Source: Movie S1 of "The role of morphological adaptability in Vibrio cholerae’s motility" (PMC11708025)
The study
The authors compare the motility of two cell forms of the bacterium Vibrio cholerae O1 El Tor (strain N16961), the usual short comma-shaped form and a long filamentous form, in media of different viscosity and at mucin borders.

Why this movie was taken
It accompanies the description of the induction method. Comma-shaped cells grown in LB are moved to artificial sea water with yeast extract and 10 µg/mL ampicillin at 20°C, to turn them into filaments; the paper's experiments used cells after 3 h or more of induction. Single panel, greyscale, no fluorescent marker: in dark-field microscopy cells scatter light and look bright on black. The methods give 120 frames per second for motility recordings, but no clock is printed and the playback rate of this file is not stated. The exact induction time and the medium during filming are also not stated. Scale bar 10 µm.

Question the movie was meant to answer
What shapes and lengths do the cells have after this treatment, and do they move, and if so how?

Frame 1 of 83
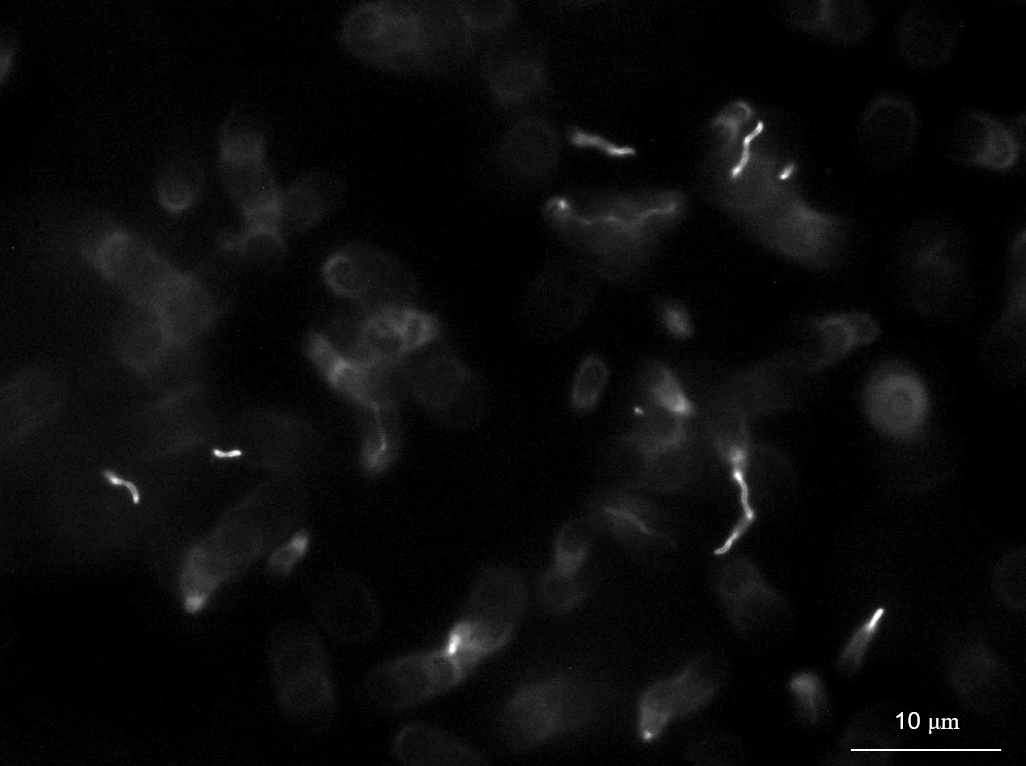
Vibrio cholerae is normally a curved rod about 1.5 to 3 µm long, driven by one sheathed polar flagellum whose rotary motor runs on sodium ions. A dividing cell first lengthens its peptidoglycan wall, then builds a septum. Ampicillin blocks the penicillin-binding proteins that crosslink this wall. In other rod-shaped bacteria, when septal synthesis is hit harder than side-wall synthesis, cells keep elongating without dividing, which is probably how filaments arise here. The experiment asks how long the treated cells have become, and whether a longer body can still swim, presumably with few or no extra flagella.

The population is now mixed. Some cells remain near the ordinary length, such as one of about 2 µm at the left, while others have reached roughly 3 to 4 µm, and two, just right of centre and above centre, extend to about 8 µm. The long bodies bend or zigzag, as expected if the comma's curvature continues along the growing wall into a shallow helix, although unfinished division sites could also make kinks. The broad, faint rings and sleeves are cells above or below focus, and tilted cells look shortened, so these lengths are minimum estimates. Flagella are not resolved, and a single frame cannot show who is swimming.

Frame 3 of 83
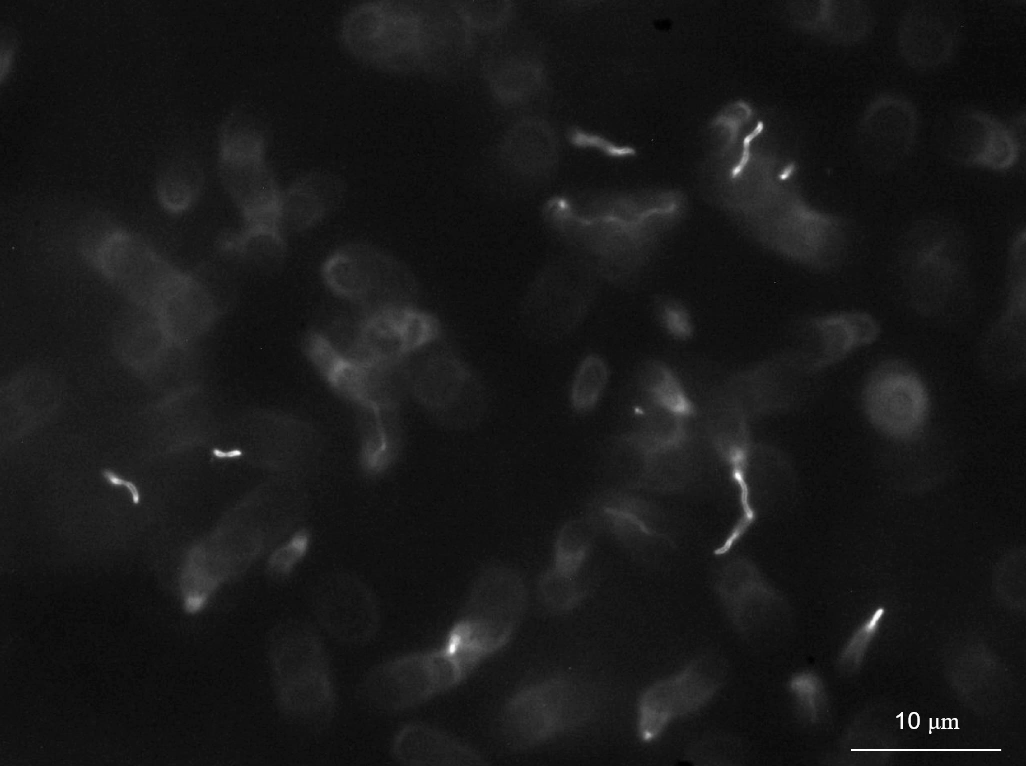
No cell has visibly swum, turned or flexed yet: the short rod of about 2 µm, the zigzag filaments and the defocused cells all keep their positions and shapes. The slight overall brightening is in the background rather than a change in how the cells scatter light.

This stillness does not yet show that ampicillin-treated cells have lost motility. In a 3D tracking study of another strain, ordinary V. cholerae averaged about 94 µm per second in buffer (PMC8478464). If these were consecutive exposures at 120 frames per second, such a swimmer would have moved one to two µm, enough to see here. Either no cell in view is swimming at that speed, perhaps because many are stuck to the glass or have idle motors, or the opening image is simply being held. The second is quite possible, since even the loose-looking, out-of-focus cells show no jiggle, so motor activity remains untested.

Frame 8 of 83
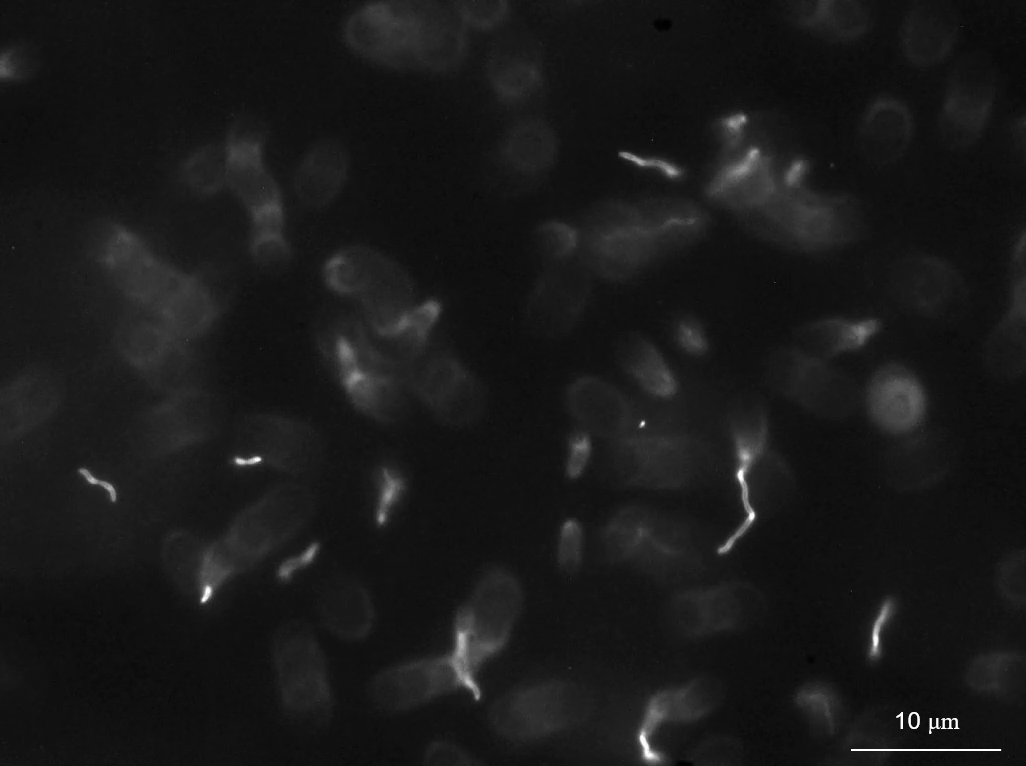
The treated cells are swimming, and elongation has not abolished flagellar propulsion. The roughly 4 µm filament above centre slides steadily along its own axis by about 3.4 µm, while the wavy cell at far left goes about 1.5 µm the other way and the short rod beside it heads right. Opposing directions rule out shared drift.

The far-left filament's slant reverses and returns within about five frames, and the short rod blurs and sharpens as it advances. This fits rigid, curved bodies rolling and wobbling, probably as counter-rotation to the flagellum, rather than cells that flex to swim. Other filaments tilt through focus, so their apparent length changes are not growth. The longest in-focus zigzag cell barely moves; it may be tethered, or its motor idle.

If frames are 1/120 s apart, the fastest here makes about 80 µm/s, though the spacing is unconfirmed. The stillness in the first frames was therefore most likely a held image.

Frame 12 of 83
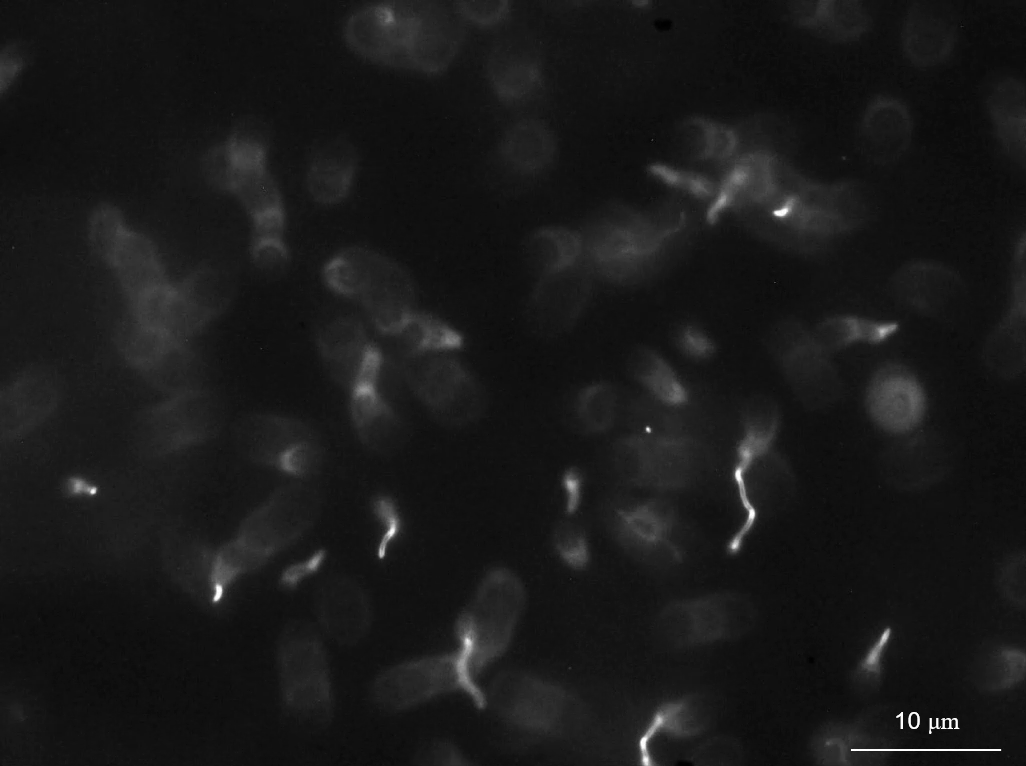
Propulsion continues in both short and elongated cells. Without direct sight of flagella, the steady headings point to rotary motors running without reversing in this interval. The short left-hand rod covers about 3 µm before blurring out of focus. The 4 µm filament above centre and the wavy filament left of centre each advance about 2 µm, in different directions. A longer body adds drag against whatever thrust the flagellum gives, which could explain the gap, but cells swimming obliquely look slower in projection, so this is not yet a length effect.

The wavy filament's visible bend keeps changing as it advances, and the lower-right cell's sharp end switches from trailing to leading poles on its downward path. Rigid curved bodies rolling and precessing would do this. The far-left cell shortens because it tilts, not because it shrinks.

The longest zigzag cell stays in place, but its lower arm swings steadily by about 0.9 µm. That weakens the idle-motor idea and favours slow rolling, perhaps while tethered.

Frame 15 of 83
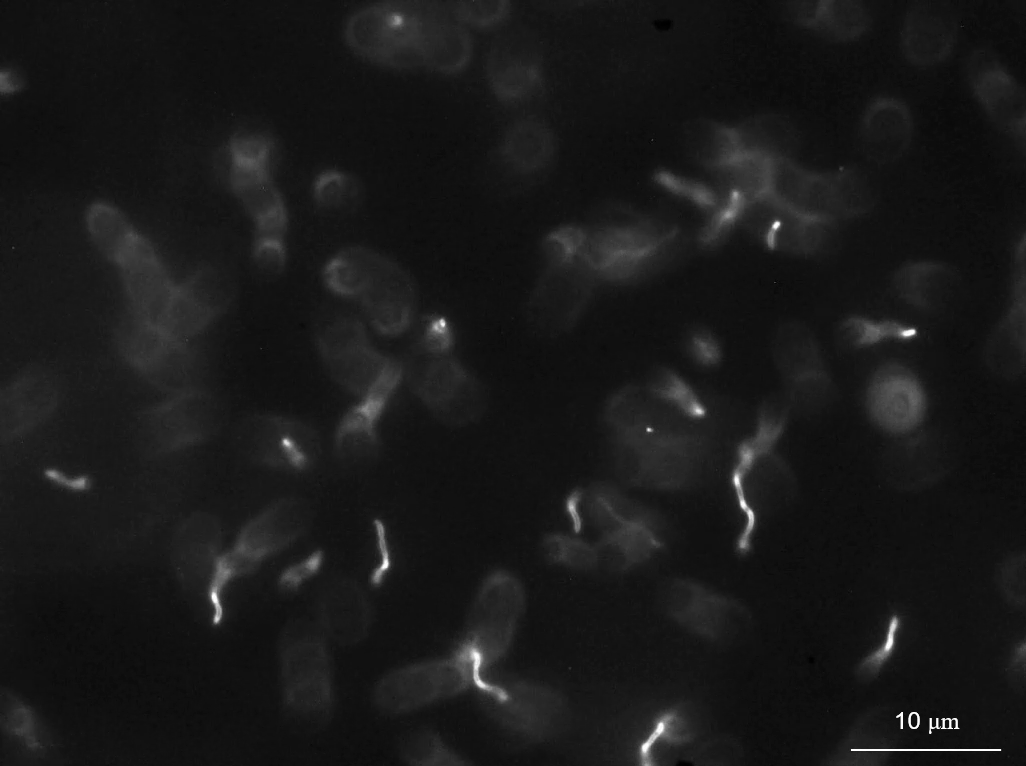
The elongated cells keep swimming, and their body rotation is now easier to follow. The wavy filament left of centre advances about 1.9 µm along its axis while its bend flips, from an upper arm leaning right to one leaning left with the kink near the leading end. A stiff, helically curved body rolling as it advances would do this, presumably as counter-torque to the flagellar motor; flexing is not strictly excluded. The short upper-right cell alternates between two nearly perpendicular orientations frame by frame as it moves about 1.6 µm, so sampling may be too sparse to count its turns.

The far-left cell lies flat again at nearly 3 µm, confirming that its earlier shortening was tilt. A filament above and left of centre instead collapses to a compact spot, probably turning nearly end-on, whether by wobble or a change of heading.

The longest zigzag cell still gains no ground, but its lower arm swings another 0.7 µm, consistent with slow rotation under tethering or heavy drag.

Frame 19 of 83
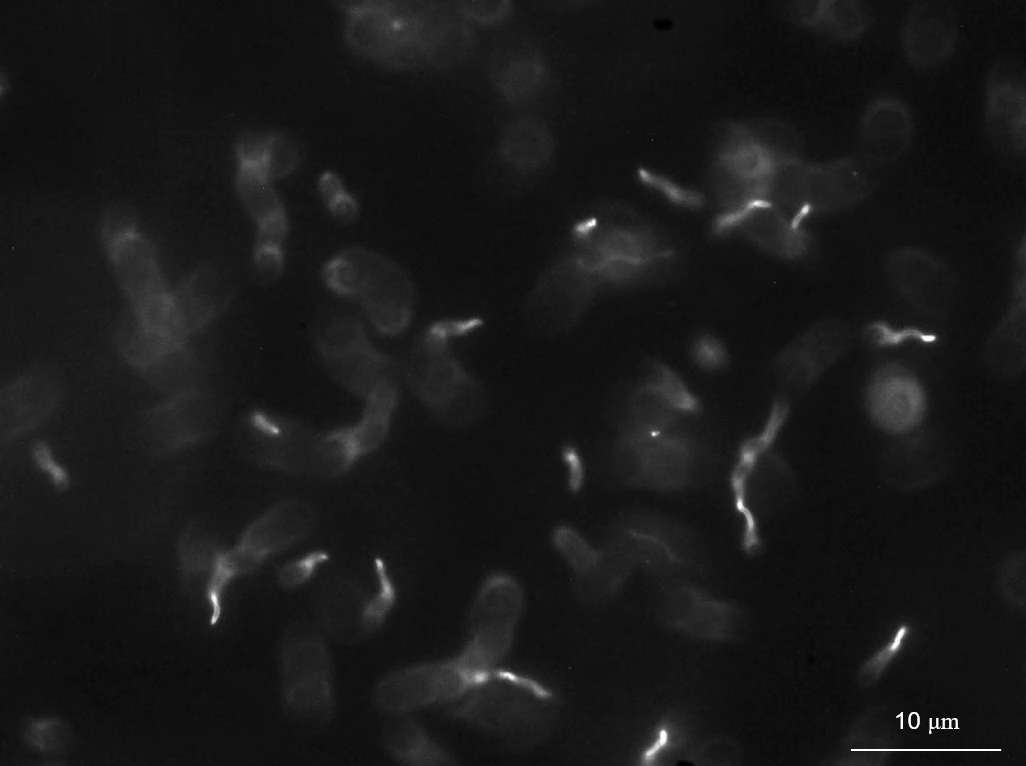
Several cells, short and elongated, now run back the way they came. The short curved cell nearer the centre turns back near frame 16 and retraces about 3 µm with its body still lying along its path; the short upper-right cell turns back at about the same frame and covers about 2 µm, still flipping. The 4 µm filament above centre backs up by about 1.5 µm along its own axis, and the short rod at left, back in focus, travels about 2.4 µm on a heading turned well past a right angle from its earlier one. The wavy filament left of centre meanwhile keeps its heading for about 2.7 µm, opposite to the curved cell, so shared flow cannot explain this. Switches in flagellar rotation probably do: in other work V. cholerae alternates forward and backward runs (PMC8478464). Similar speeds in the filament and the curved cell weaken the drag-based gap suggested earlier, although obliquity still limits the comparison.

The wavy filament's trailing arm leans left, then right, stands upright and leans left again within about three frames. That near-repeat supports a rigid body rolling once per cycle, roughly 40 turns per second if the spacing is 1/120 s and no turns are missed.

The cell that had collapsed to a spot opens into a body of about 3.4 µm while its blurred end stays near the same place, either pivoting on an attached pole or turning into the focal plane. The longest zigzag cell comes further into focus, now about 10 µm, so the earlier 8 µm was an underestimate, not a sign of growth.

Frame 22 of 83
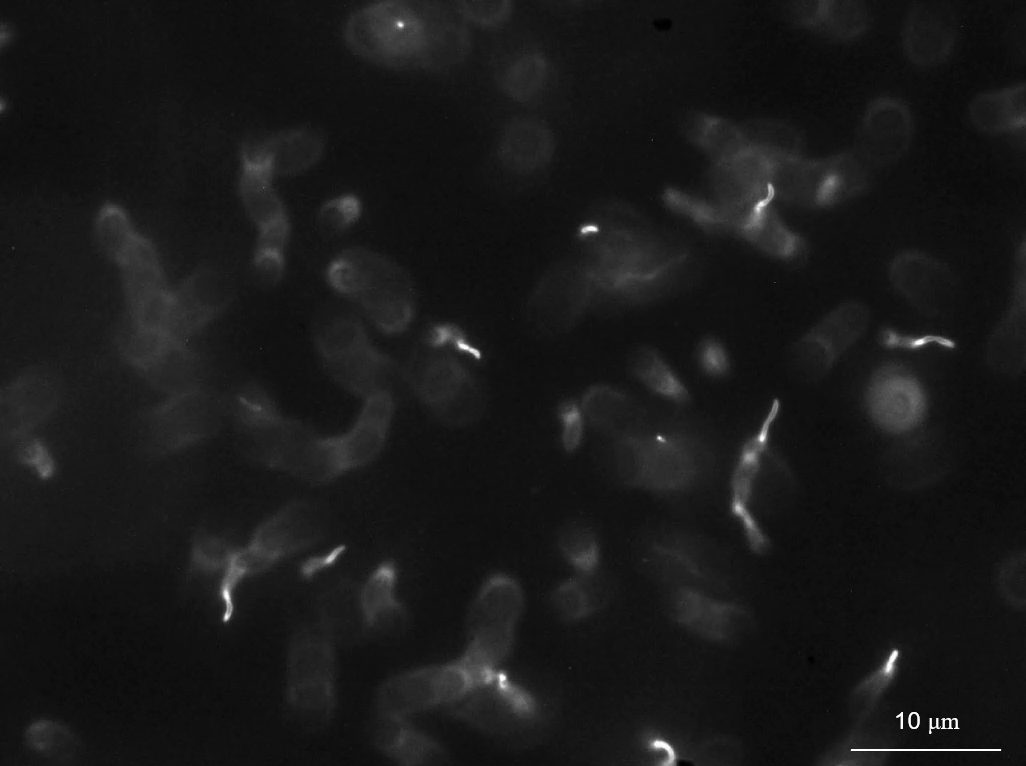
Some cells are spending their motor activity on turning in place, while others turn it into travel. The roughly 3.5 µm cell above and left of centre swings its sharp end steadily through about 2 µm while its blurred end stays put. This favours the pivot suggested earlier over a turn into the focal plane, probably around a pole held to the glass or a neighbour. A short cell above centre changes orientation every frame and briefly shows a shallow S before foreshortening to a compact spot, yet it gains no ground and stays in focus, so it too may be held.

Among the free cells, the filament of over 4 µm above centre ends its brief backing and advances again by about 2 µm on nearly its old heading, while the short curved cell near the centre extends its return run by about 3 µm. Both blur as they go, so oblique paths again limit the comparison.

In the longest zigzag cell, focus passes from the lower arm to the upper without net travel, as a rigid helix rolling or tilting would show.

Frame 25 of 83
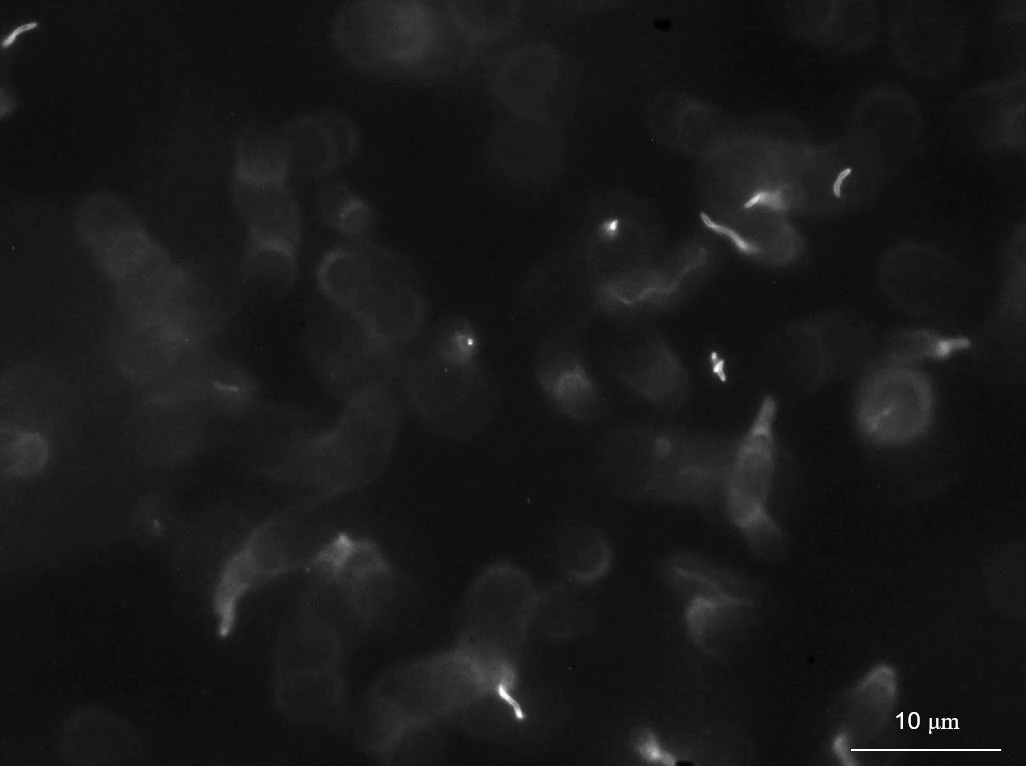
The population occupies several depths, and a focus shift now brings another layer into view, so most fading cells have not swum away. The longest zigzag cell blurs along its whole body without moving sideways, while the roughly 8 µm filament above centre sharpens. That filament makes several similar bends, which supports a shallow helix over one or two stalled division kinks. A compact cell of about 2 µm near the centre resolves into three offset lobes, probably helical turns seen at a steep tilt, though constrictions could look similar.

Motility continues through the shift. The 4 µm filament above centre advances almost 3 µm and sharpens into a clear S next to the multi-bent filament, the filament at right moves its tip by about 1 µm, and another S-shaped cell nearly 3 µm long enters at the upper left edge. The short cell above centre keeps reorienting but shifts about 1.5 µm sideways, which weakens the earlier suggestion that it was held. A nearby short cell at upper right turns from upright to nearly flat with little travel, so wobbling and progress remain unevenly coupled.

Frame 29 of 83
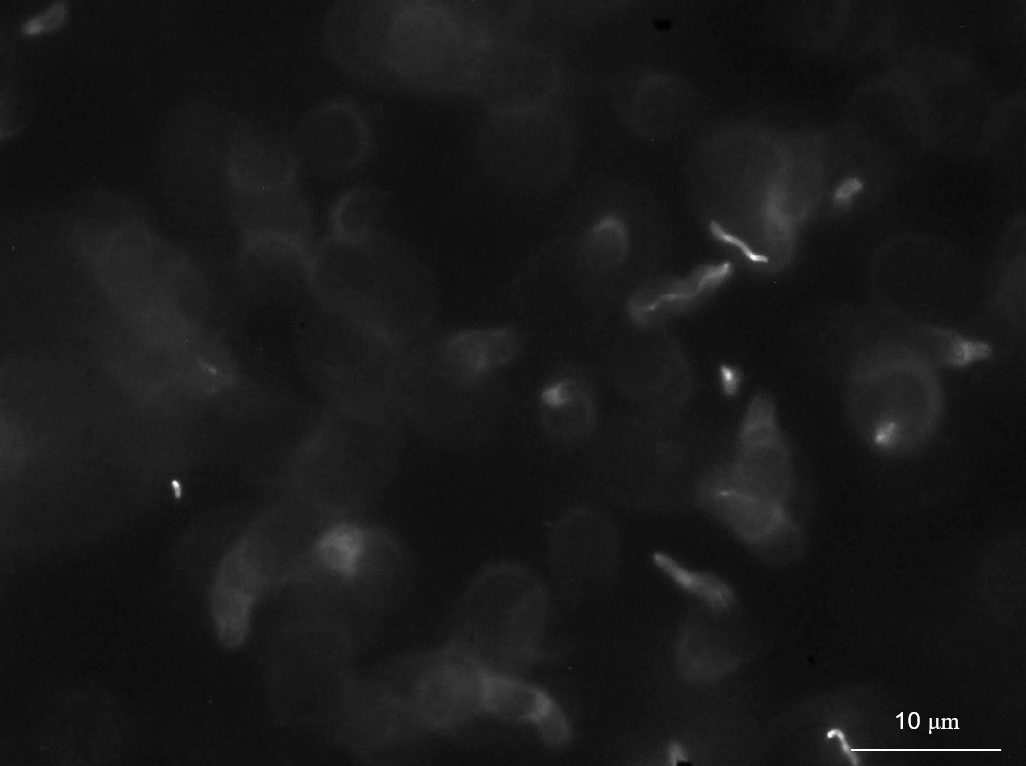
Long filaments are still moving, and several cells are changing depth as they go. The multi-bent filament above and right of centre shifts steadily by about 1.7 µm. It is not clean evidence of swimming, because the shift is partly sideways to its axis. The S-shaped filament of about 4.4 µm beside it and the lobed cell below also shift about 1 µm the same way. The lobed cell has crept in roughly this direction since the early frames, so weak local flow probably contributes, while the blurred longest cell resists it, as an attached cell would. The S-shaped filament, so quick earlier, now hardly outpaces this drift.

Self-propulsion is clearer elsewhere. A compact cell at lower left covers almost 3 µm as it sharpens, so it is probably swimming obliquely into the focal plane. The leading tip of the bottom-centre filament travels a similar distance on a very different heading, through depth, and blurs, so its apparent lengthening is not growth.

The lobed cell and the upper-right comma both collapse to compact blobs with little travel. Tilting toward end-on, plus defocus, would hide their shape without any change in the cell wall.

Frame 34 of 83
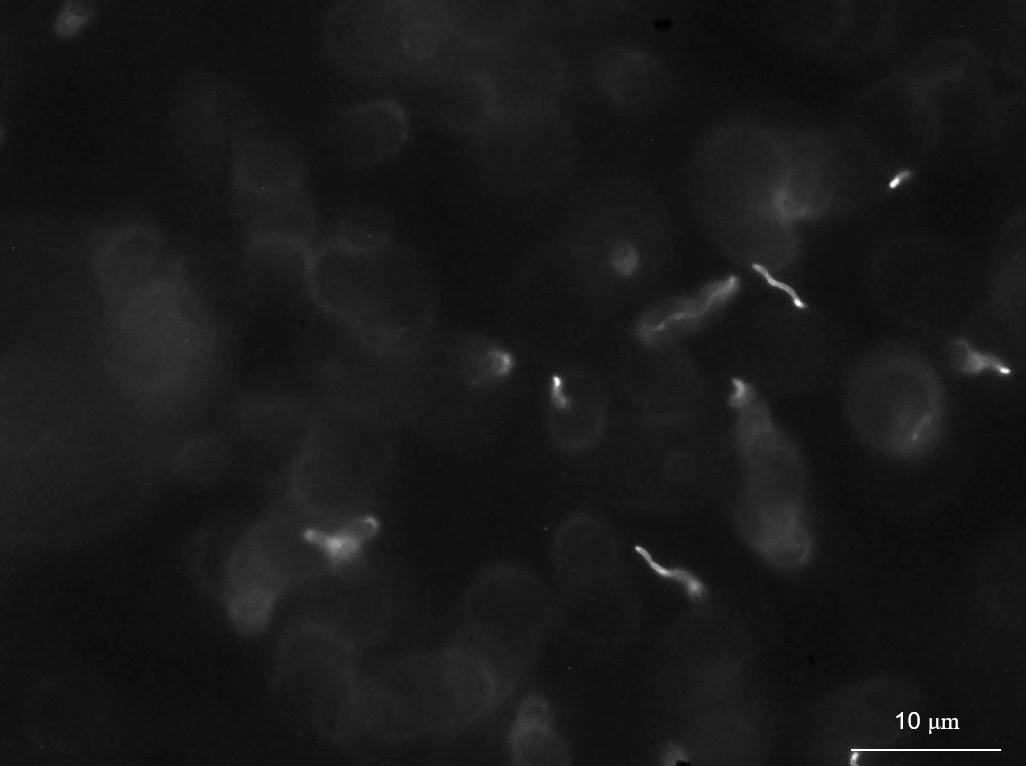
Elongated cells are clearly swimming: the 4.3 µm S-shaped filament above and right of centre slides about 4 µm almost exactly along its own axis, its bends changing slightly as a rolling helical body would. That is near 95 µm/s if frames are 1/120 s apart, so weak flow, suggested for it earlier, cannot be the main cause. Flow remains plausible for the neighbouring multi-bent filament, which shifts only about 1 µm, almost purely sideways. Against that drift, the roughly 5 µm filament below centre moves about 1.4 µm tip-first as it sharpens, so it is probably self-propelled too.

The upper-right comma re-expands from its blob and travels about 3.6 µm while flipping orientation nearly every frame. Its collapse was therefore tilt and defocus, and its wobble accompanies efficient propulsion here.

The compact lower-left cell blurs as it continues, supporting oblique swimming through the focal plane. Nearby, a defocused blob resolves into a V-shaped body about 5 µm across, either one kinked filament or two touching cells.

